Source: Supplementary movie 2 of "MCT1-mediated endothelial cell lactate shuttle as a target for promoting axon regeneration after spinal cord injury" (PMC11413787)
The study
The authors study lactate handling by endothelial cells and neurons in mouse spinal cord injury and in culture. Here, mouse cortical neurons carrying Laconic, a FRET-based intracellular lactate sensor delivered by lentivirus, are cultured with bEnd.3 mouse brain endothelial cells. The two cell types are seeded on opposite sides of a removable two-well insert, then allowed to migrate together.

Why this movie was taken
To follow the sensor live once the two cell types have met. Single panel: bright field (grey) with CFP fluorescence of the sensor (blue/cyan). The CFP/YFP ratio of Laconic rises with intracellular lactate; YFP is not evident in this view. Medium with 10 mM lactate was added 30 min before imaging. Methods give one image every 30 s for 30 min on a live-cell confocal microscope. No clock, scale bar or cell labels are visible. The caption gives only the movie number, so it is unsure whether this field was chosen for neurons with or without endothelial contact, or whether the neuronal cells are instead the CATH.a line.

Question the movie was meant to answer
Does the CFP signal of the lactate sensor change over time in this culture, and if so, in which cells?

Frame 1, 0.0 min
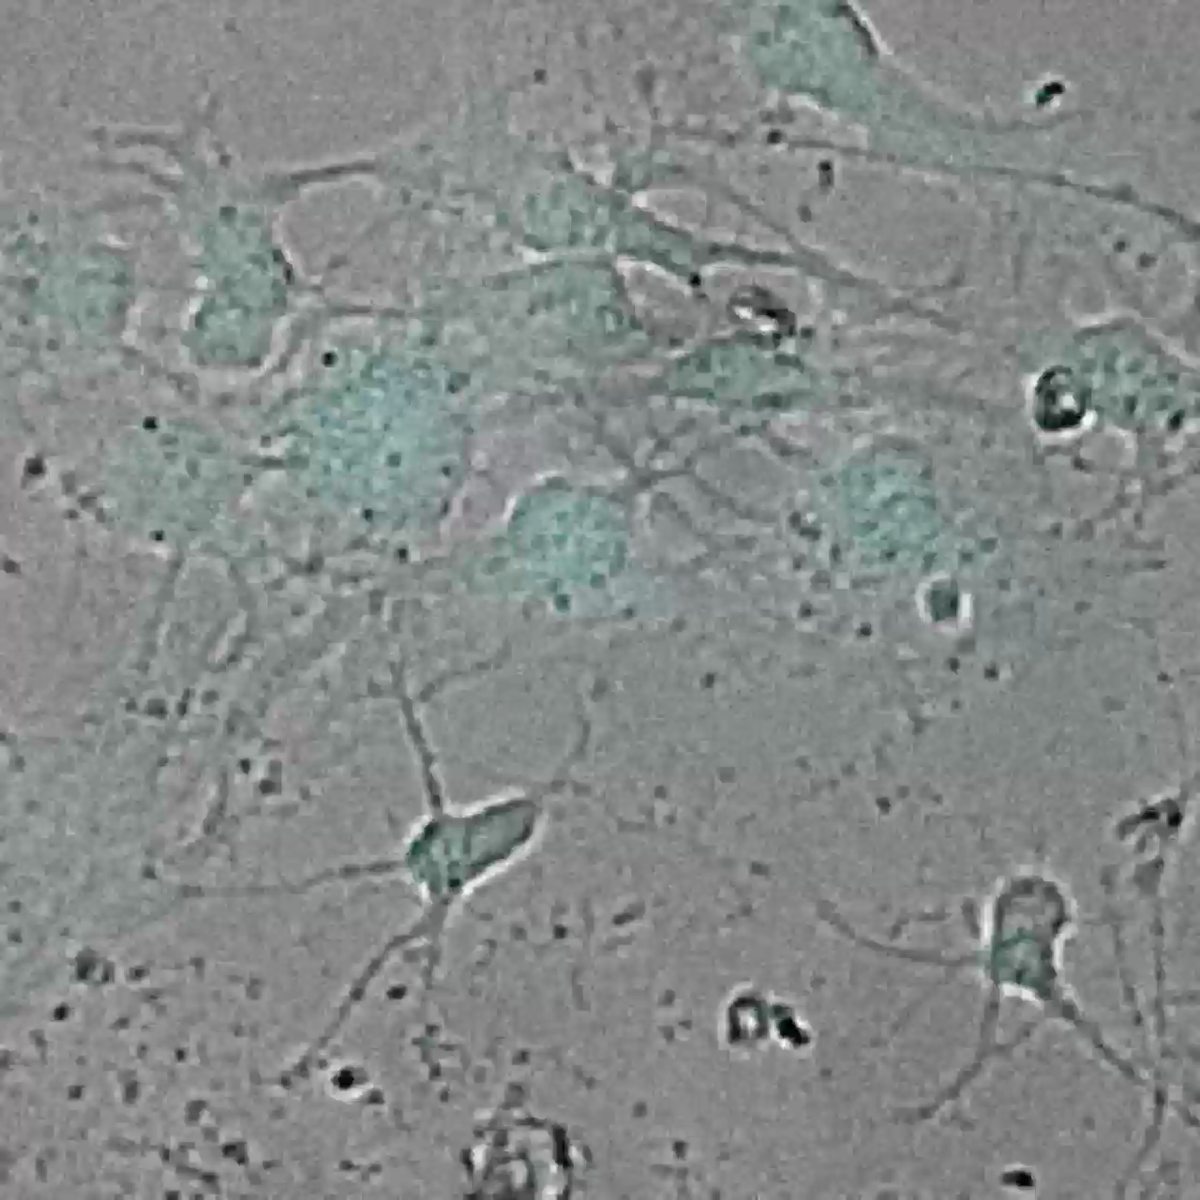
This culture lets neurons and brain endothelial cells share one pool of lactate. In other work, lactate crosses cell membranes with protons through monocarboxylate transporters (mainly MCT2 in neurons, MCT1 in endothelium), and lactate dehydrogenase converts it to pyruvate for the mitochondria. Laconic reports the cytosolic balance between entry, production, use and export: lactate binding lowers FRET, so the CFP donor brightens relative to YFP. CFP alone also depends on sensor expression and cell thickness, so differences between cells cannot be read as lactate concentrations; change within a cell is more useful.

The cells have already had 10 mM lactate for 30 minutes, so this is a loaded state, not a pre-lactate baseline, and the first uptake has probably passed. Two cells with compact, raised bodies and thin branching processes look like neurons and carry modest CFP in their somata. Broader, spread cells meet and overlap in a band beside them, with CFP strongest over their thick central regions and faint in their thin margins. These may be endothelial cells, glia from the cortical preparation or flattened neuronal-line cells; if endothelial, their signal would suggest viral carry-over or autofluorescence. The attached cells look intact, among scattered debris and a few rounded, probably dying cells.

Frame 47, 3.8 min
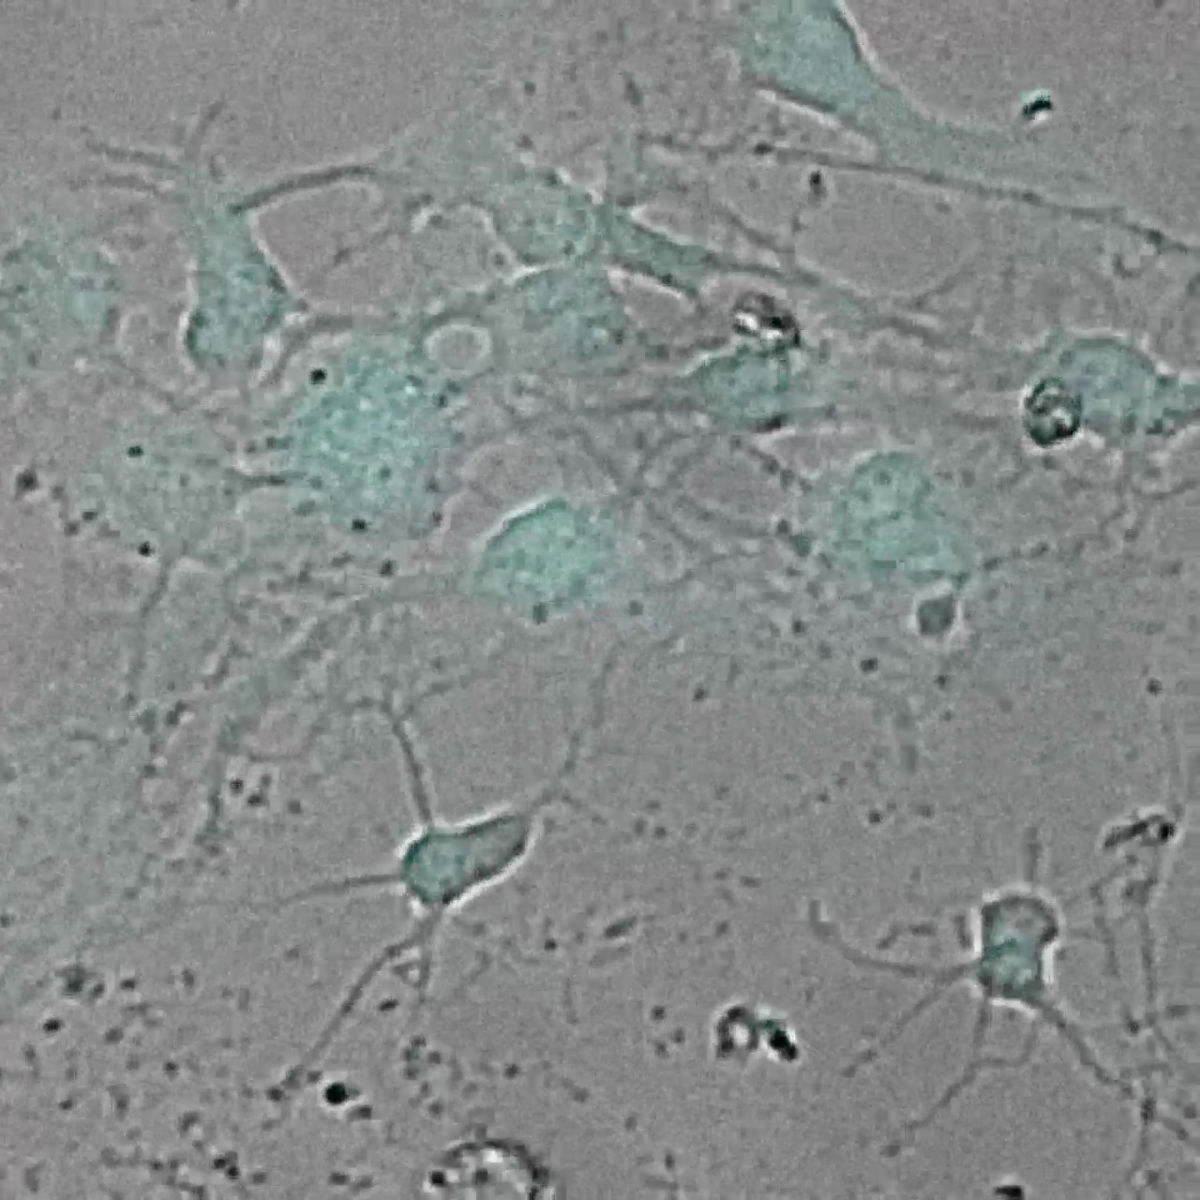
The loaded cells brighten slightly together while the spread cells remodel. CFP rises in the first two to four minutes in nearly all cells, by about 15% on average in the spread cells, and in both neuron-like somata. A joint lactate rise is possible, but so general a change fits focus or detection at least as well. After that it levels off, which would fit lactate entry balanced by use and export, or a sensor near saturation at 10 mM; CFP without YFP cannot separate these.

The spread cells change shape within minutes. One at the edge of the group goes from a two-lobed to a smoother, tapered body. Between the brightest spread cell and the process linking the edge cell to its neighbours, a rounded clear space opens within about 1.5 minutes and widens to about half a neuronal soma length. It is probably a gap opening as thin margins pull apart, though a hole through one thin cell or a large vacuole is possible. Actin-driven protrusion and myosin contraction typically work at this speed. The neuron-like cells keep their main branches, so the loaded medium is causing no visible acute damage.

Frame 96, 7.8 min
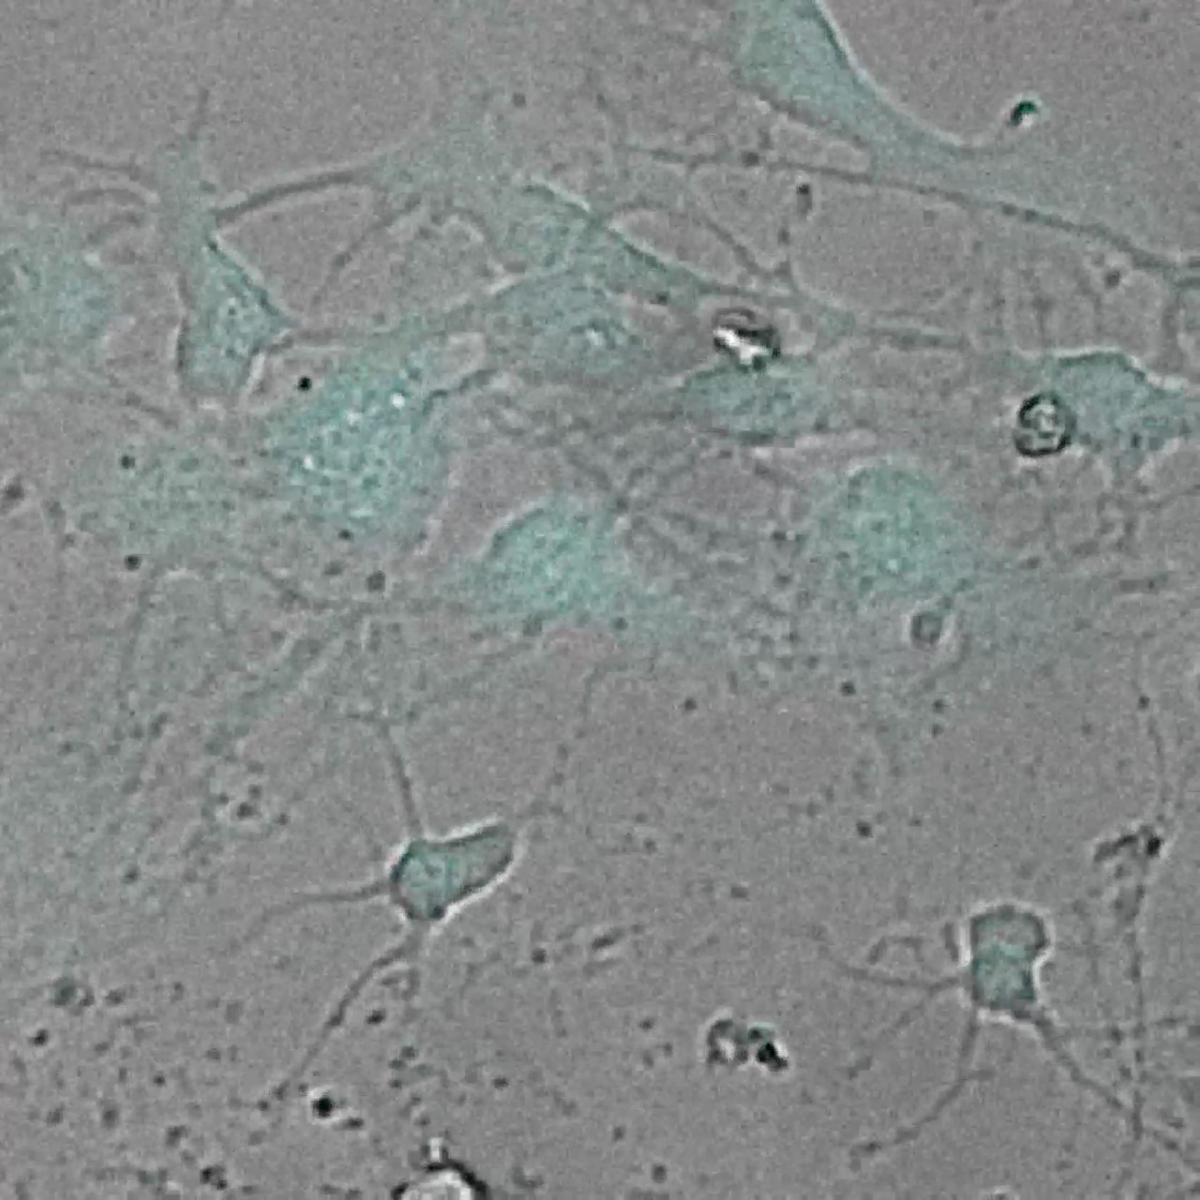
The lactate-loaded cells hold their sensor signal, with CFP level in the spread cells and in both neuron-like somata, while the spread cells keep reshaping their contacts. A steady balance or a near-saturated sensor both remain possible.

The clear space beside the linking process stays open, is widest at about 4.5 to 6 minutes, then becomes angular and narrows. This favours an opening bordered by moving cell margins over a vacuole. The edge cell beside it narrows to a triangle while its neighbours' thin processes are still sharp, so that change is probably real and driven by local actomyosin tension. The brightest compact cell in the band softens its sharp border, through spreading or a small focus shift.

The left-hand neuron extends a thin neurite from its tapered tip toward the compact cell; at about 5 to 7 minutes it can be followed most of the way to that cell's margin. Part of it was already visible at the start, so this is probably an existing neurite and not rapid growth. Membrane contact is not resolved.

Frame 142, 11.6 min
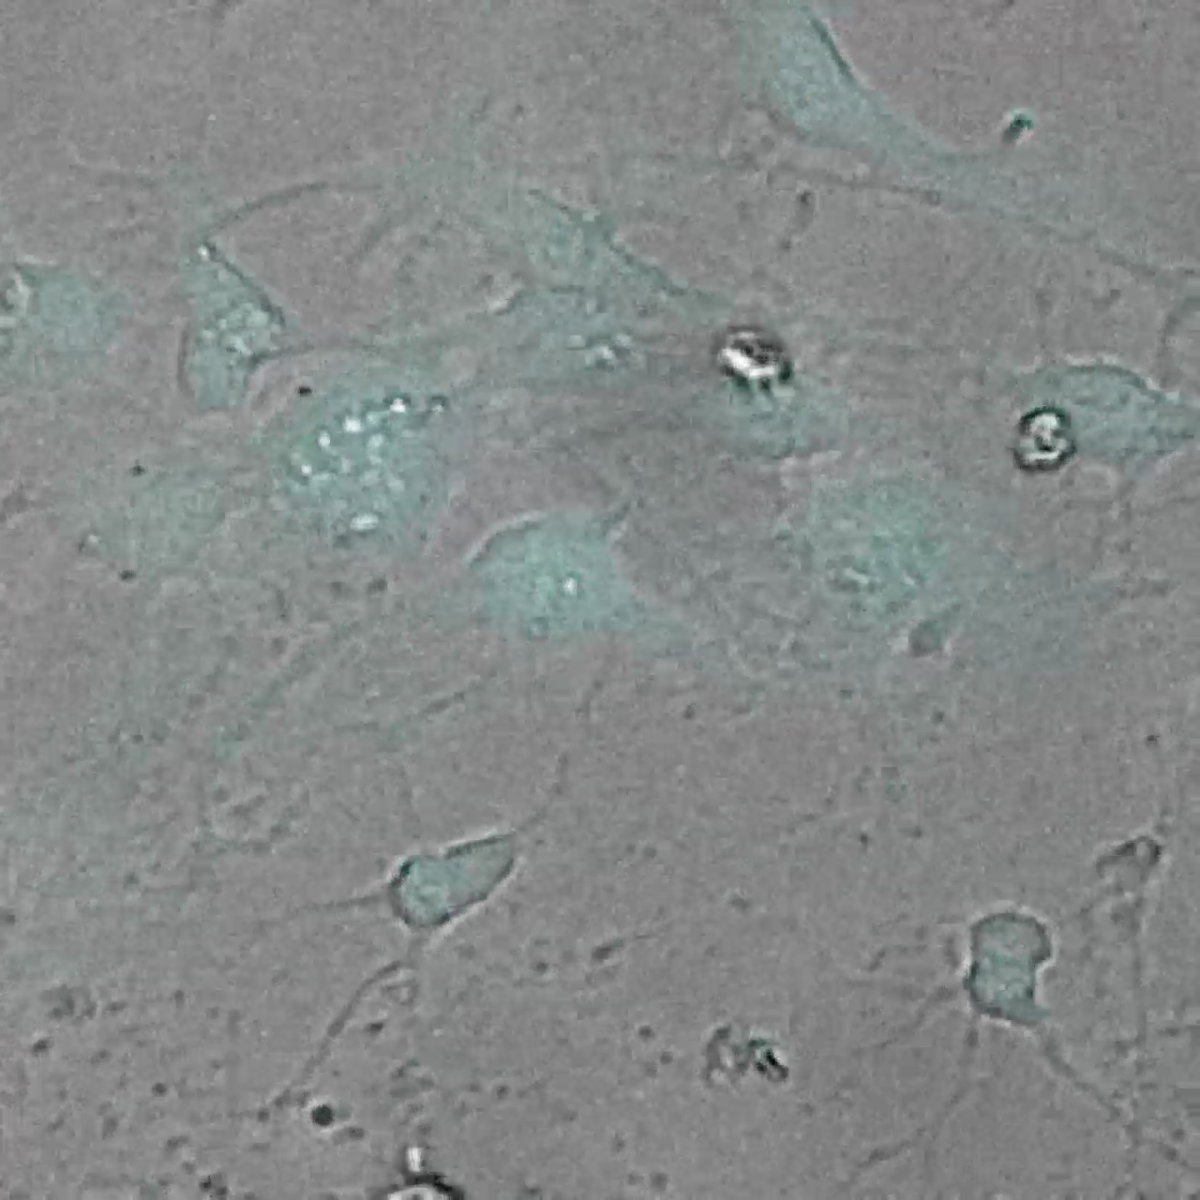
The cells show no detectable cell-specific lactate response. CFP eases by less than a tenth on average across the spread cells and is flat in the neuron-like somata, which fits a shared focus or bleaching effect, balanced lactate fluxes or a near-saturated sensor.

The clear space beside the linking process narrows and becomes faint, from about half a soma length to a small remnant, so the margins around it probably close in. Endothelial cells can open and reclose holes through a single thin cell when RhoA is inhibited (PMC10959525), but a gap between cells is simpler here; fading contrast may exaggerate the closure.

The brightest spread cell increasingly reveals clustered, refractile granules around its thick centre, with fewer in neighbouring cells. These are probably lysosomes, endosomes or lipid droplets. They sharpen while thin neurites and cell margins fade across the culture, so a shifting focal plane explains them better than new vesicle formation or local lactate accumulation, and the fading neurites are not evidence of retraction.

The compact bright cell in the band regains a crisp border on the side facing the other spread cells, so its softening was probably at least partly focus.

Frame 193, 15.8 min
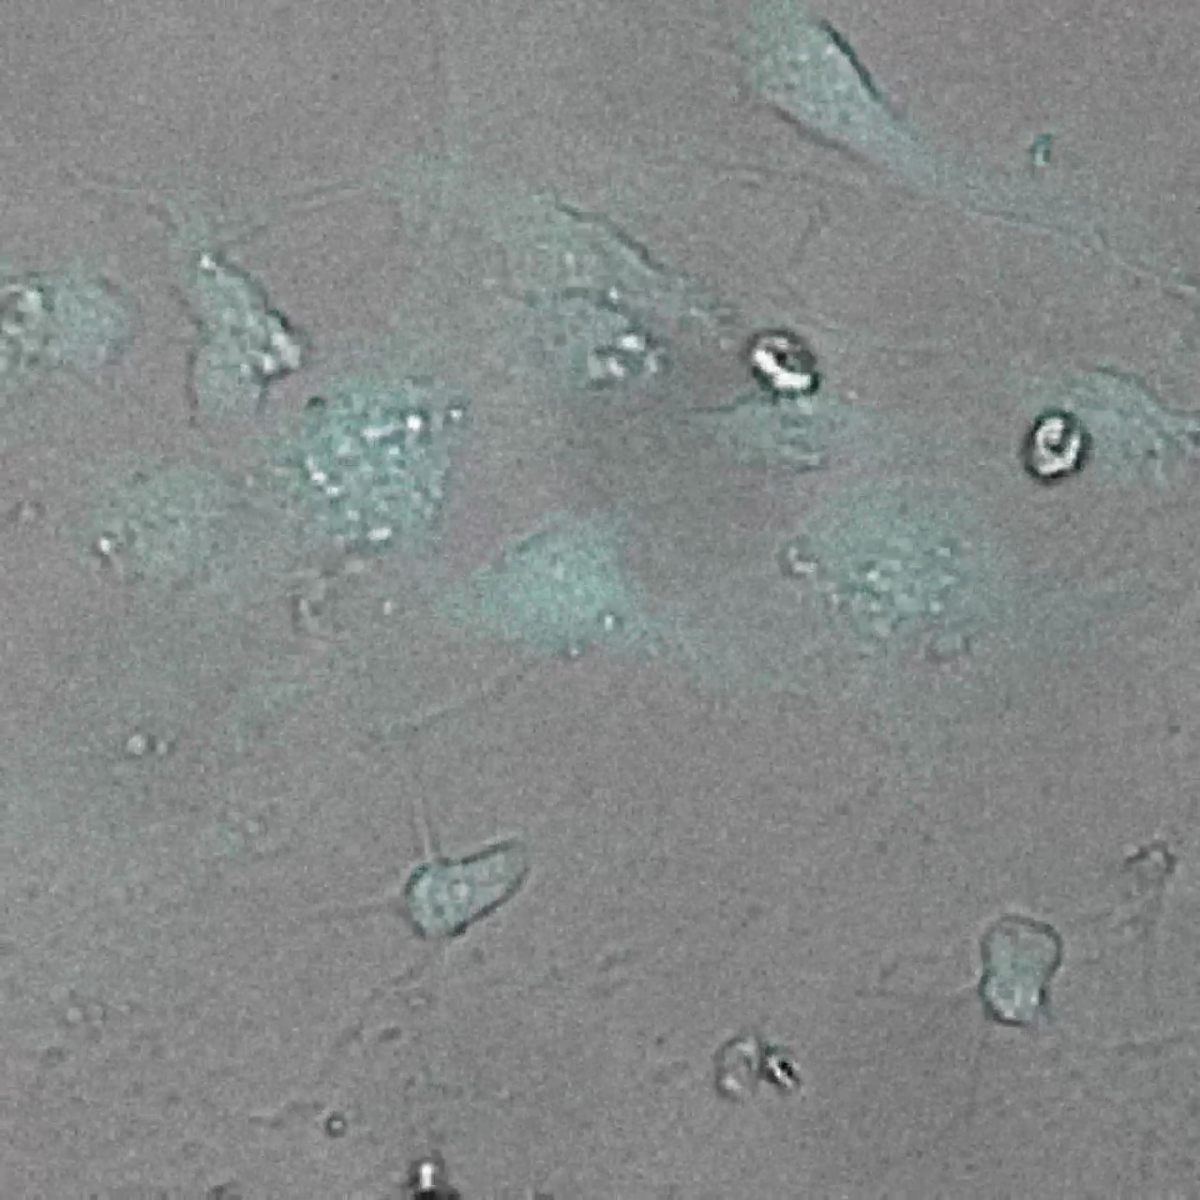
The culture still gives no cell-specific lactate change. CFP stays in the same spread cells and in both neuron-like somata, drifting down by about 5% in the spread cells on average. This is a weak test, because the focal plane is passing through the thin parts of the cells.

That passage shows how the cells are built. In unstained cells, thin processes lose contrast at focus and reverse it on the other side: the neuronal somata turn from darker to brighter than their surroundings while their neurites almost vanish. The neurites have therefore lost contrast and not retracted. Refractile granules stand out in several spread cells, clustered around their thick centres, as expected for lysosomes, endosomes or lipid droplets crowded near the nucleus. The left-hand soma's short, straight, now bright process lies where its dark ascending neurite ran earlier, so it is that neurite and not new growth.

The edge cell's triangular body becomes narrower and more irregular, with a refractile bulge on one flank, perhaps from local contraction, though changing focus alters outlines too. The compact bright cell's border blurs again.

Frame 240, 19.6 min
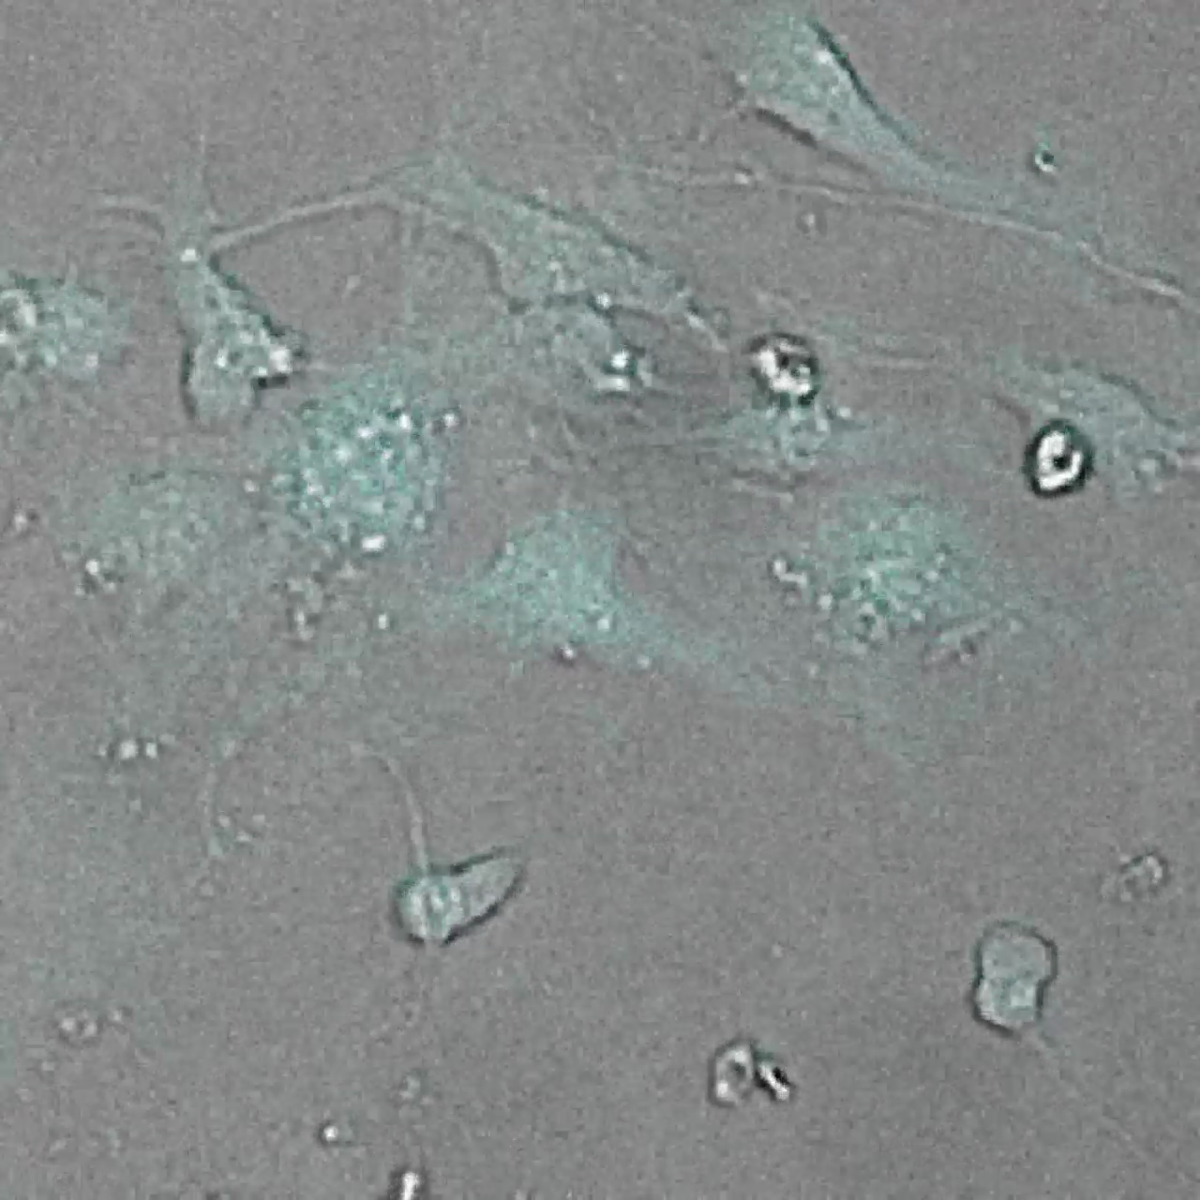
The neurons and spread cells show no convincing lactate change. CFP averages the same at the end of the interval as at the start, with a brief brightening of several cells near its end, and neither neuron-like soma rises steadily.

Thin processes reappear with reversed contrast, now bright where they were dark, and show again how the culture is connected. A strand runs from the edge cell's tapered tip to its neighbour, along the line of the link seen at the start, and the neighbour's margin curves inward around the large gap between them. This is a gap spanned by a lasting, probably taut strand, and part of the edge cell's apparent contraction was probably optical. The left-hand neuron's ascending neurite now traces about a soma length, curved as it was when dark. Growth that fast would be unusual, and its earlier presence argues against it.

One rounded cell resting on a small spread cell loses its smooth, bright crescent and looks granular, while the other rounded cell keeps its ring. That may be surface blebbing in a dying cell, rotation or focus.

